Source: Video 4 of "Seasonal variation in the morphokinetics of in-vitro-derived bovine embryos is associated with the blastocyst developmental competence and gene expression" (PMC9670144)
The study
The authors collect cumulus-oocyte complexes from slaughterhouse cow ovaries in the cold and hot seasons, mature them in vitro (22 h), fertilise them with frozen bull semen (18 h), and culture the putative zygotes in a time-lapse incubator for about 190 h. They compare the timing, morphology and pattern of early development between seasons.

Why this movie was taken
It is one of a set of representative recordings illustrating the categories used to score embryos. It shows one putative zygote, individually cultured in a dish well (single panel). The season is not stated. No fluorescent marker or dye is mentioned; images are greyscale, taken under red light (635 nm) with a ×20 objective, NA 0.35. The system images every 5 min in seven focal planes. The clock at lower right gives hours, probably post-fertilisation (the paper's time 0), and runs from 22.6 to 34.7 h in the usable frames. No scale bar is visible.

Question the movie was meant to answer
Does this putative zygote divide during the recording and, if so, when and in what manner?

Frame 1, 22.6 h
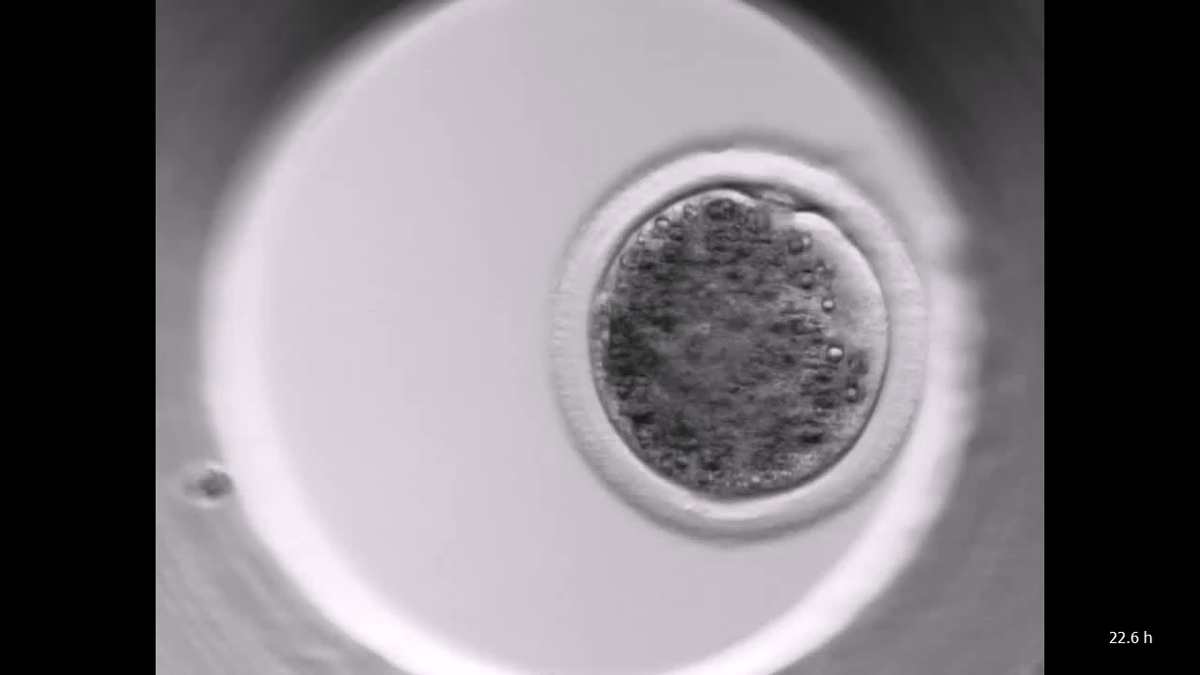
This is a putative bovine zygote at the one-cell stage, with no cleavage furrow at 22.6 h. The cell fills most of its zona pellucida, the thick glycoprotein shell, leaving only a narrow perivitelline space. A small flattened body lies in that space above a shallow dip in the cell surface; it is probably a polar body, but one view cannot show whether there are one or two.

Lipid droplets scatter light and darken the ooplasm, as is typical of cattle, so pronuclei could be present but hidden. Fertilisation is therefore unproven here. The organelles are unevenly spread: dark, granular cytoplasm fills most of the cell, while a clear cortical cap lies along one side, bordered by larger refractile droplets or vesicles. This suggests that lipid and organelles have been moved away from that cortex, though the cause is unknown.

In other work, the sperm triggers calcium oscillations that complete meiosis II and release cortical granules. Two pronuclei then form, replicate their DNA and are drawn together by microtubules before the first mitosis. In one bovine time-lapse study, first cleavage came on average at about 31 h after insemination in embryos that later made blastocysts and at about 35 h in those that arrested (PMC10036495). An actomyosin ring then splits the cell. The recording tests whether this cell divides, when, and whether it does so cleanly into two blastomeres.

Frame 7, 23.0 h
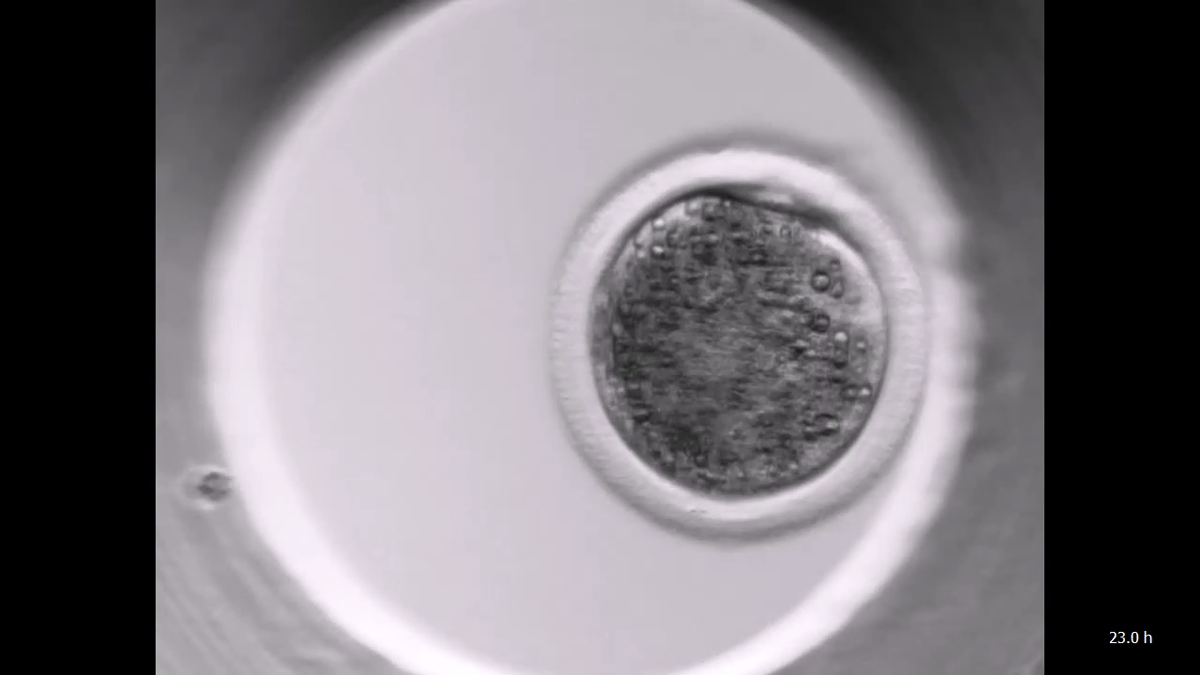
The zygote stays one cell, but its cortex and cytoplasm are rearranging. The dip beneath the probable polar body opens into a broad, nearly flat stretch of surface, and the perivitelline space above it widens slightly. A committed cleavage furrow would deepen, so this smoothing argues against the dip being an early one. Changing actomyosin tension in the cortex probably reshapes the surface here, although a small roll of the cell could contribute.

Along the clear cap, the larger droplets or vesicles shift slightly outward and dark, granular cytoplasm moves in, so the cap narrows, almost entirely after 22.7 h. The exclusion of organelles from this cortex is therefore reversible over tens of minutes. Cytoplasmic flow driven by the cortex is a likely cause, though a tilt or focal shift could mimic part of it. Pronuclei remain undetectable, so the cell-cycle stage and fertilisation are still unproven.

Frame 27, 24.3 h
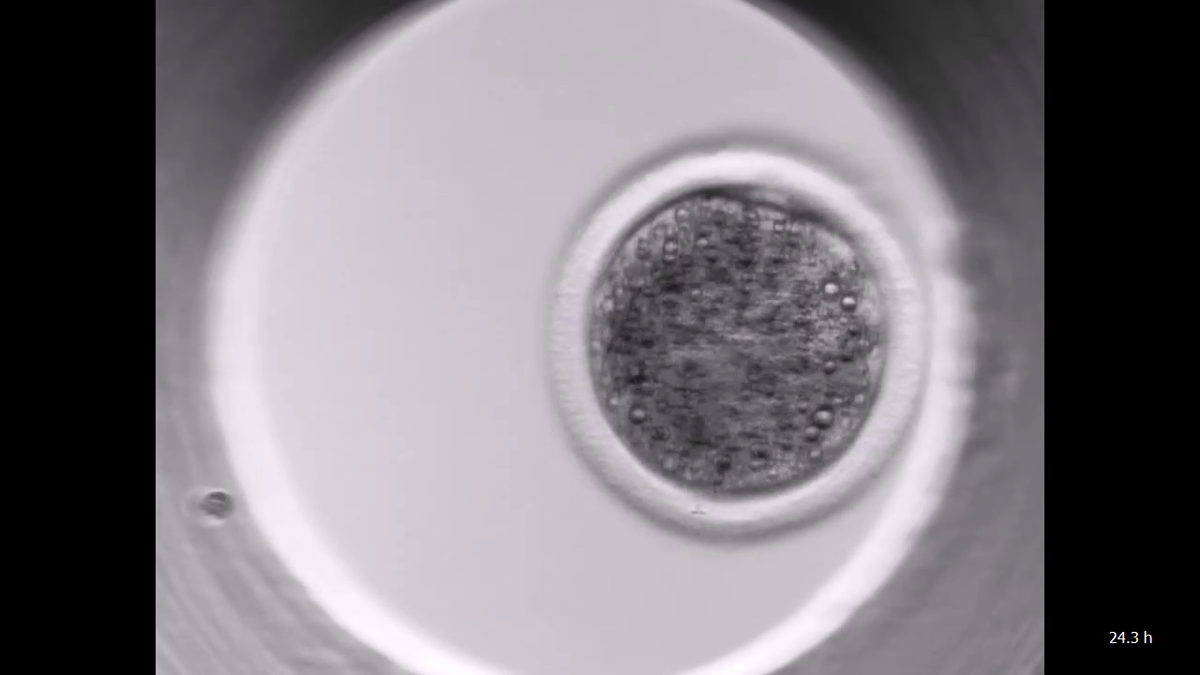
The zygote remains a single cell without a furrow at 24.3 h, and its cytoplasm becomes more evenly spread. Granular material fills most of the former clear cap, leaving only a thin pale patch of cortex near the probable polar body. Most of this happens by about 23.6 h. After that, the larger droplets or vesicles on that side drift only slightly, and others are visible around much of the cell margin. The organelle asymmetry was therefore temporary, which fits cytoplasmic flow that slows once material has been redistributed. Some droplets switch from dark to bright centres between 23.2 and 23.6 h, so a change in their focal height accounts for part of the new look.

The surface beneath the probable polar body bulges gently outward again, narrowing the perivitelline space. Renewed cortical tension could round the cell this way. Rounding can accompany entry into mitosis, but this change is too slight to show it, and no pronuclei or spindle can be made out.

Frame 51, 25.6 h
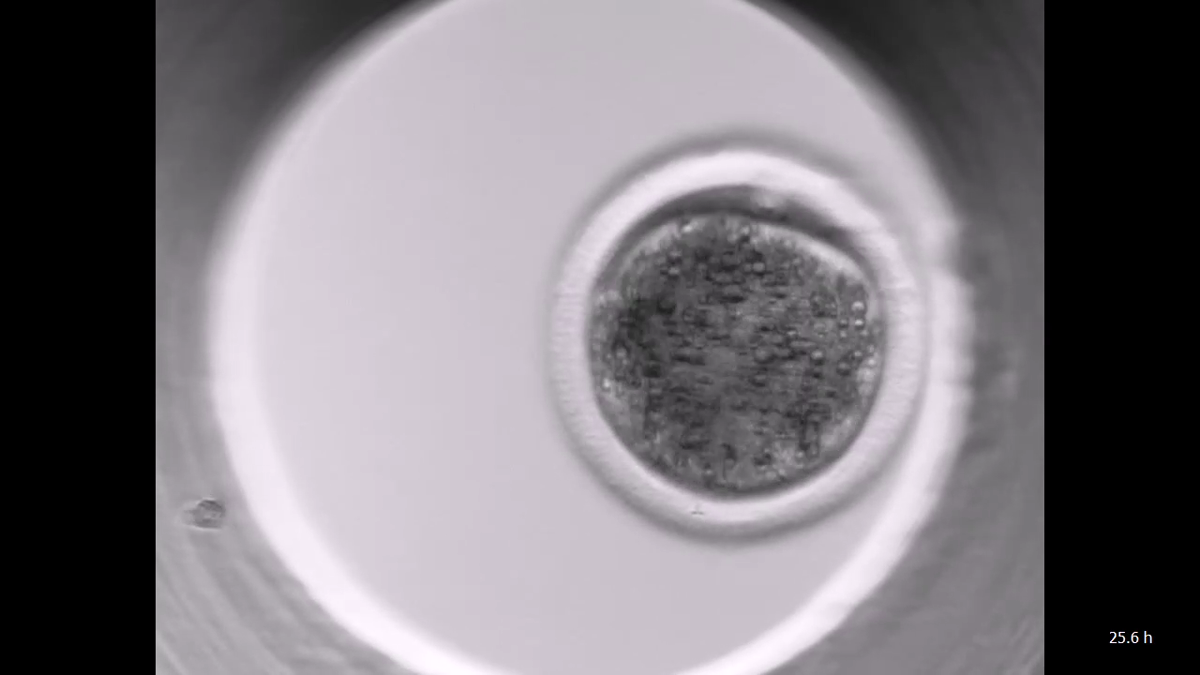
The zygote is still one cell at 25.6 h, but its cortex draws away from the zona on the side of the probable polar body, which stays near the shell as the perivitelline space opens into a broad crescent. The surface first flattens, by about 24.9 h, and changes little until 25.4 h. It then withdraws further and becomes domed. The rest of the cell stays close to the zona, so this is local reshaping, not a furrow.

As the surface becomes domed, a thin, clear cortical rim appears beneath it and dark granules lie further inward. The droplet-poor cortex is therefore re-forming, this time as a rim instead of a broad cap. Actomyosin contraction probably drives both changes, perhaps as the cell prepares for mitosis. However, the smaller outline could also reflect tilt, extension in depth or fluid loss, and a focal shift may explain the fainter large droplets. A slightly paler central area is too indistinct to identify as pronuclei or a spindle.

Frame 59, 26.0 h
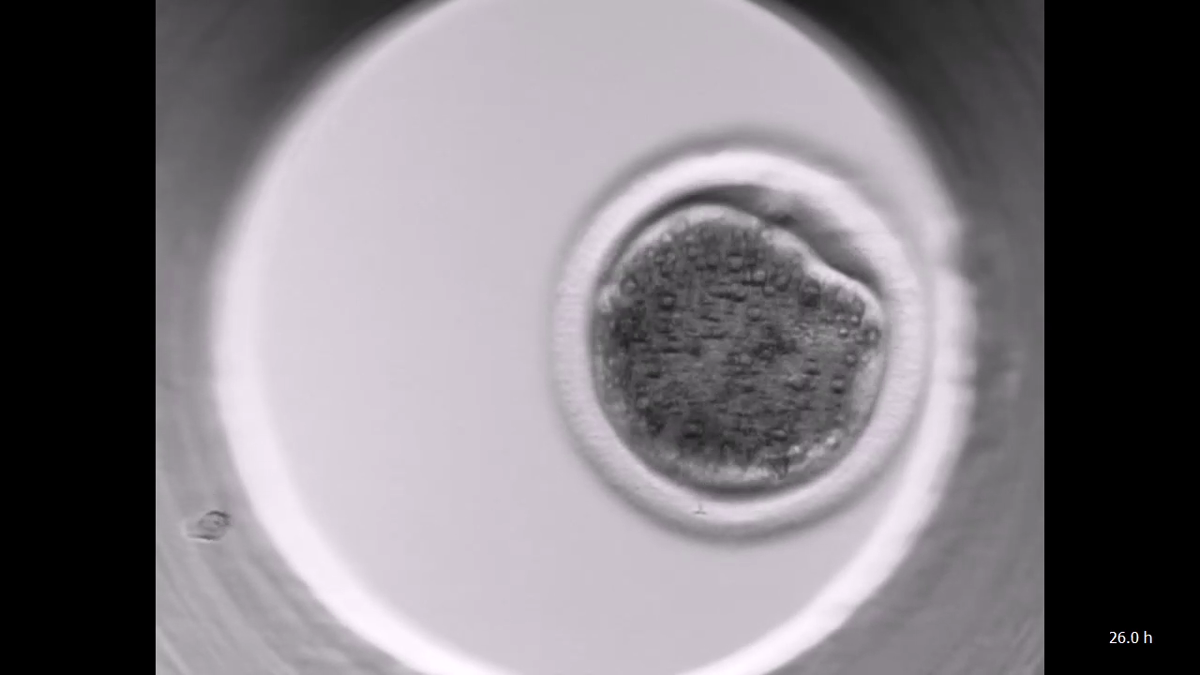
The zygote's cortex buckles inward on one side by 26.0 h, the sharpest deformation so far and a possible start of cleavage. From 25.6 to 25.9 h, the surface beside the probable polar body gradually flattens. It then quickly becomes a concave notch, while the neighbouring surface bulges outward. The notch has no visible partner on the opposite side, and the cytoplasm remains continuous, so the cell is still undivided. A one-sided furrow is plausible, since in the C. elegans zygote one side of the cytokinetic ring ingresses before the other (PMC12013513). An earlier dip smoothed out, however, so this one must deepen to count as a furrow.

Granular cytoplasm also draws away from much of the cell edge, leaving a clearer cortex along the notch and in patches on the opposite side. Actomyosin-driven flow and microtubule-based transport could both contribute to this, although focal changes may exaggerate it. No spindle is visible, so a disordered cortical contraction without normal mitosis remains possible.

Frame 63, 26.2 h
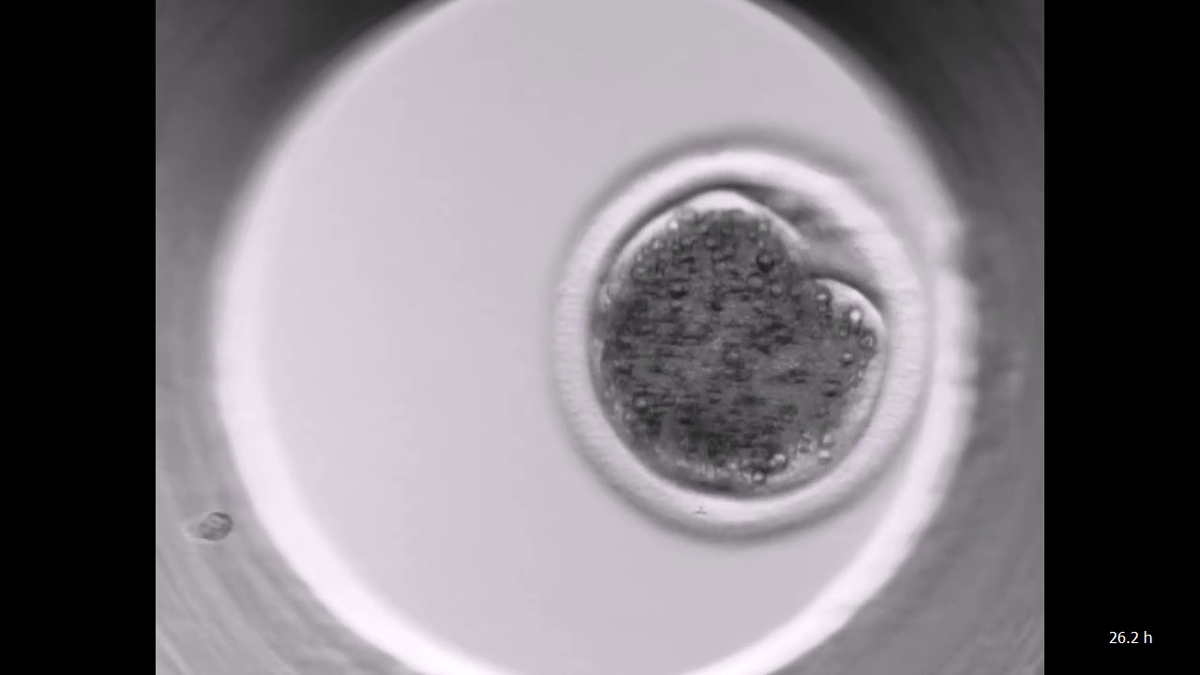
The zygote now appears to be starting cytokinesis: the notch deepens over about ten minutes instead of smoothing out as the earlier dip did, becoming a sharp cleft between two rounded shoulders by 26.2 h. A contractile actomyosin band probably pulls the membrane inward here, while displaced cytoplasm pushes out the neighbouring cortex. Ingression is still one-sided. The opposite surface stays smoothly curved and the cytoplasm remains continuous, so there are no separate blastomeres yet.

The clear cortex that lined the notch is now mainly on the shoulders, and granular cytoplasm reaches the cleft. Cortical flow toward the furrow could carry organelles there, although the new slope of the surface may alter the contrast. Along the opposite margin, granules refill part of the clear rim.

The cleft opens near the probable polar body. A first cleavage plane through the polar-body pole is one long-standing model in mouse, but a recent study found that the plane follows the zygote's shorter diameter more closely, with no significant difference in the few bovine zygotes scored (PMC11741683). The site may therefore be coincidental. A single cleft on a nearly round cell does not yet show where the plane will run, so the daughters' sizes cannot be predicted. Without a visible spindle, normal mitosis remains unproven.

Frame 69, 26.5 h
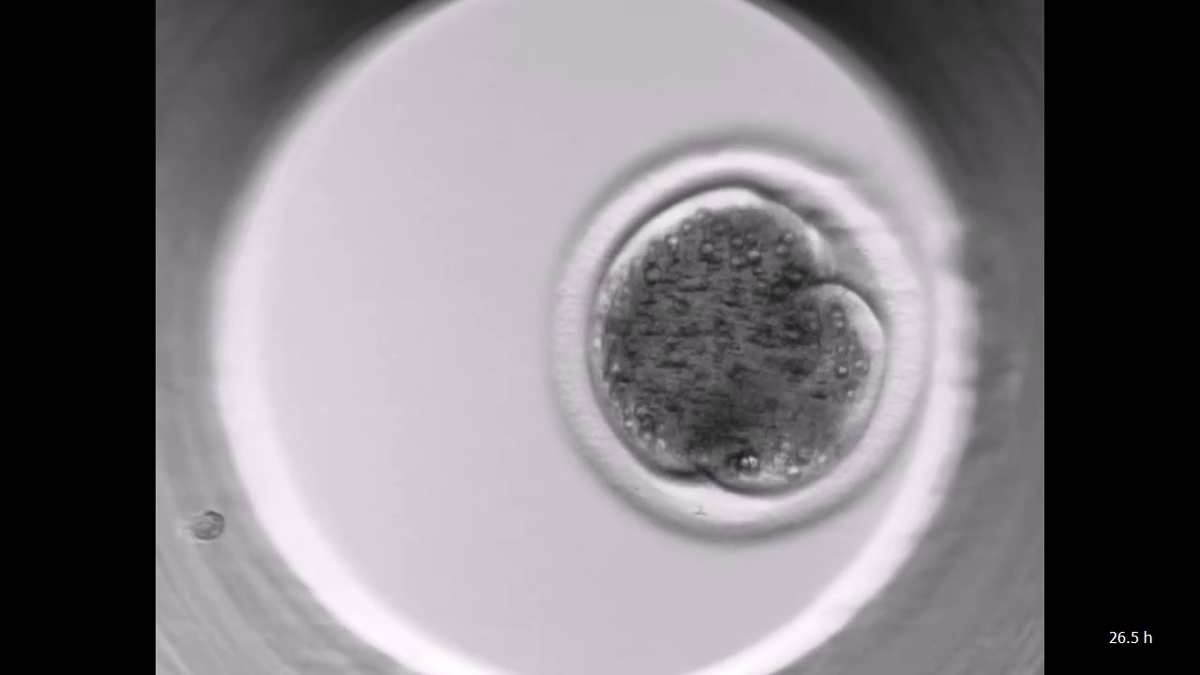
The zygote now furrows from both sides, which strengthens the case for cytokinesis. The surface opposite the first cleft flattens by 26.3 h, indents at 26.4 h and forms a small, sharp notch by 26.5 h. The first cleft stays deeper and narrows as its shoulders round toward each other. These two indentations are probably the leading and lagging parts of one actomyosin ring closing unevenly, although two separate furrows of an irregular division would look similar so far.

Dark, granular cytoplasm gathers at the first cleft and inside the new notch, while clear cortex remains on parts of the outer shoulders. Cortical flow toward the furrow fits this pattern, though membrane folding also darkens these sites. Cytoplasm still appears continuous between them, so division is incomplete. A line joining the notches would leave one daughter larger in this view, but tilt could exaggerate the difference. No spindle or daughter nuclei are visible, so chromosome segregation remains unknown.

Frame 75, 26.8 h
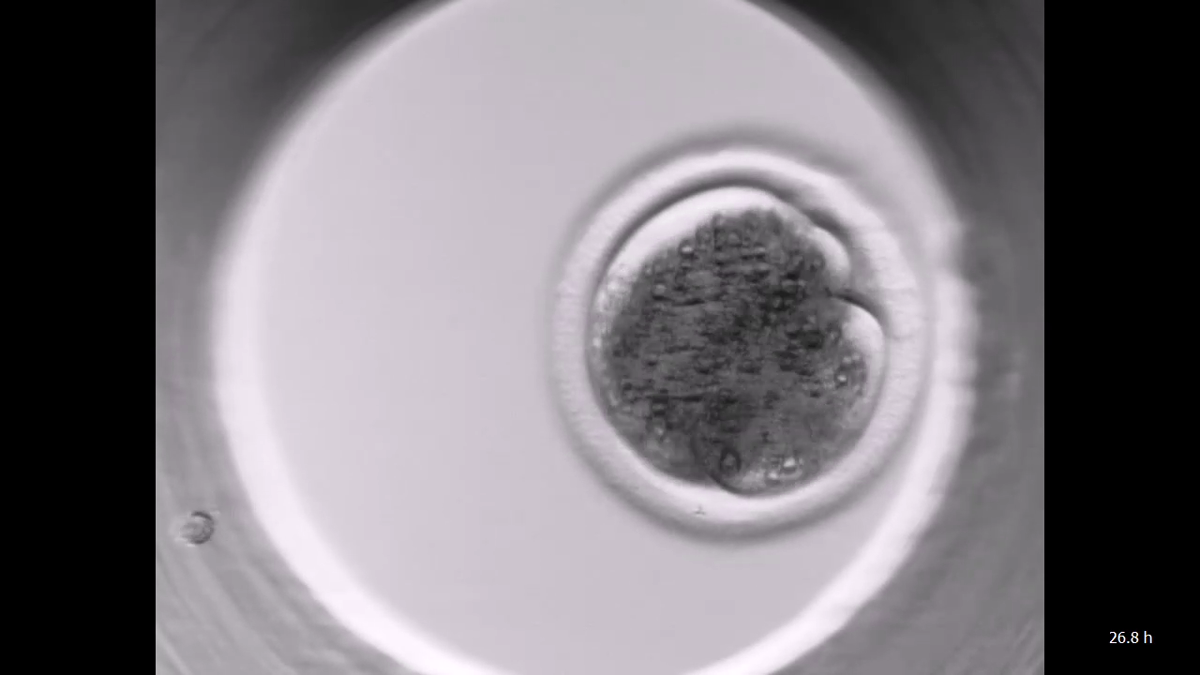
The zygote continues cytokinesis, and the sides of its furrow are probably beginning to press together. The shoulders of the first cleft converge, leaving a narrow dark seam by 26.7 h. Opposite, the notch loses its open gap, but a curved edge runs inward from it at 26.6 h and is distinct again at 26.8 h. This edge is probably furrow membrane, with one future blastomere partly overlapping the other. Neither boundary can be followed across the dark cytoplasm, so separation is unproven. Because the open clefts become shallower instead of deeper, partial furrow regression also remains possible.

Organelles retreat further from the cortex as a clear crescent widens along the larger side, away from the furrow, and a clear cap grows on the smaller shoulder. Cortical flow or spindle microtubules could carry granules inward, although changing focus alters some droplets. The clearing on both sides fits one coordinated division, but no nuclei are visible to confirm chromosome segregation.

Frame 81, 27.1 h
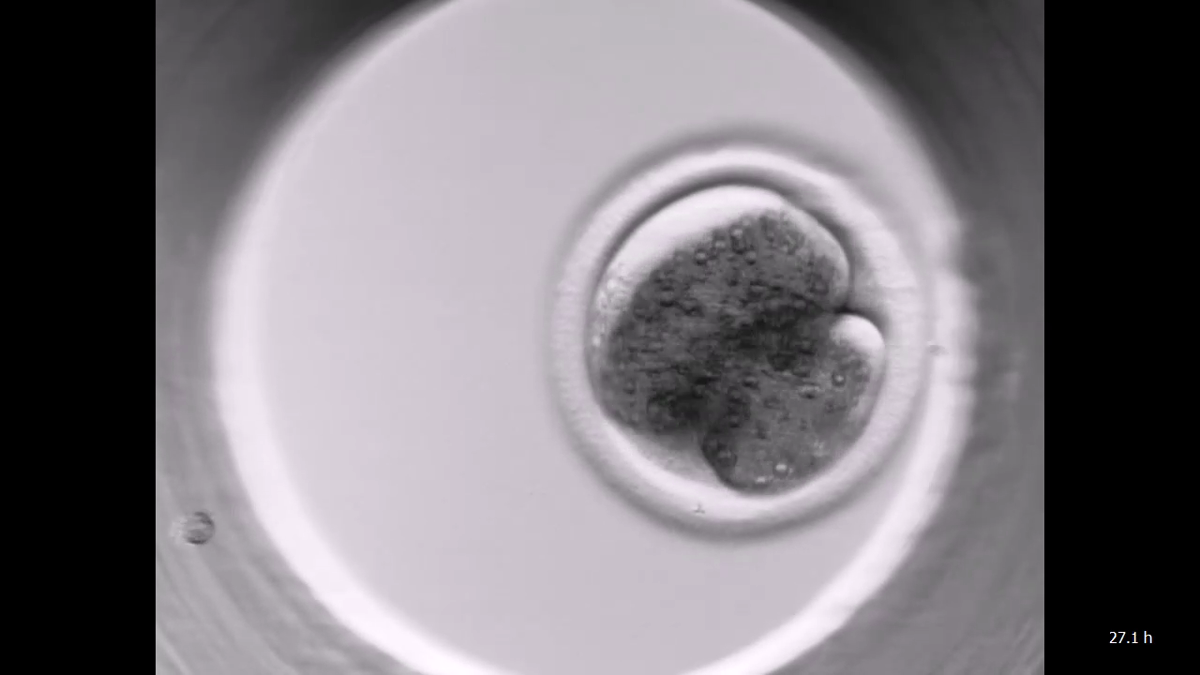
The zygote's furrow is now organising into a single division plane, making the partial regression I raised less likely. Dark cytoplasm condenses by 27.0 h into an uneven diagonal band joining the two clefts. This is probably lipid and organelles crowded along the ingressing membranes, or one daughter overlapping the other. The band supports one actomyosin ring over two unrelated furrows, but no continuous membrane crosses it, so separation remains unproven.

At the second cleft, the smaller future blastomere gains a sharp, curved edge and the larger one draws back from the zona beside it, leaving a pale wedge by 27.1 h. This wedge is probably perivitelline space opening as the larger daughter rounds up. Its margin on that side is still gradual, probably because the surface slopes in depth, so a thin layer of organelle-poor cytoplasm could remain within it.

At the first cleft, the larger daughter's lobed shoulder smooths and fills with granules, while its clear crescent widens away from the furrow. The smaller daughter keeps a compact clear cap. Organelles are therefore still moving during cytokinesis, and the daughters look unequal in this view. No nuclei are visible.

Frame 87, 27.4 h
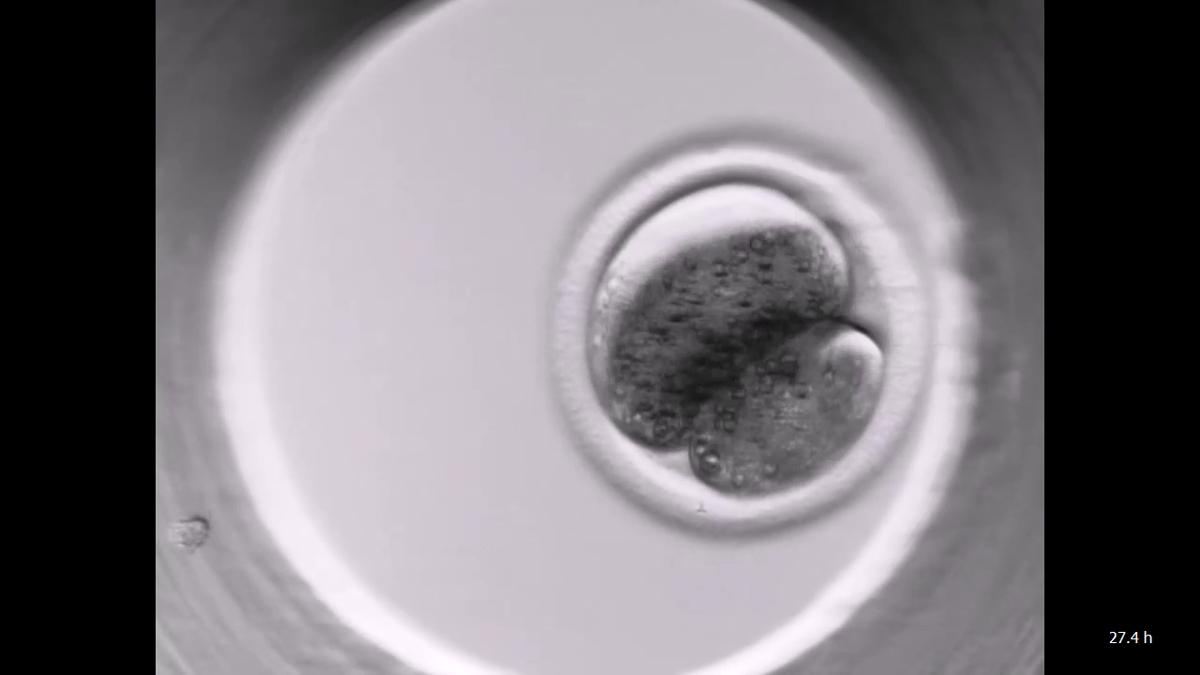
The zygote is close to completing cytokinesis and now looks like two blastomeres pressed together, although full separation is unproven. The dark band becomes nearly continuous between the clefts by 27.3 h. By 27.4 h the smaller daughter has a smooth, curved edge running inward from the first cleft. The band is probably the steeply sloped or overlapping contact between the daughters, with lipid crowded beside it. A cytoplasmic bridge could still be hidden there; in other animal cells, one usually persists until abscission.

At the second cleft, the larger daughter gains a sharp, rounded border by 27.2 h, which strengthens the reading of the pale wedge as perivitelline space. This gap then shrinks as both sides round toward each other, probably as the cortex relaxes after constriction.

The larger daughter's clear crescent persists with a smoother inner edge, while granular cytoplasm spreads into the smaller daughter's clear cap, thinning it. The daughters still look unequal, and no nuclei are visible.

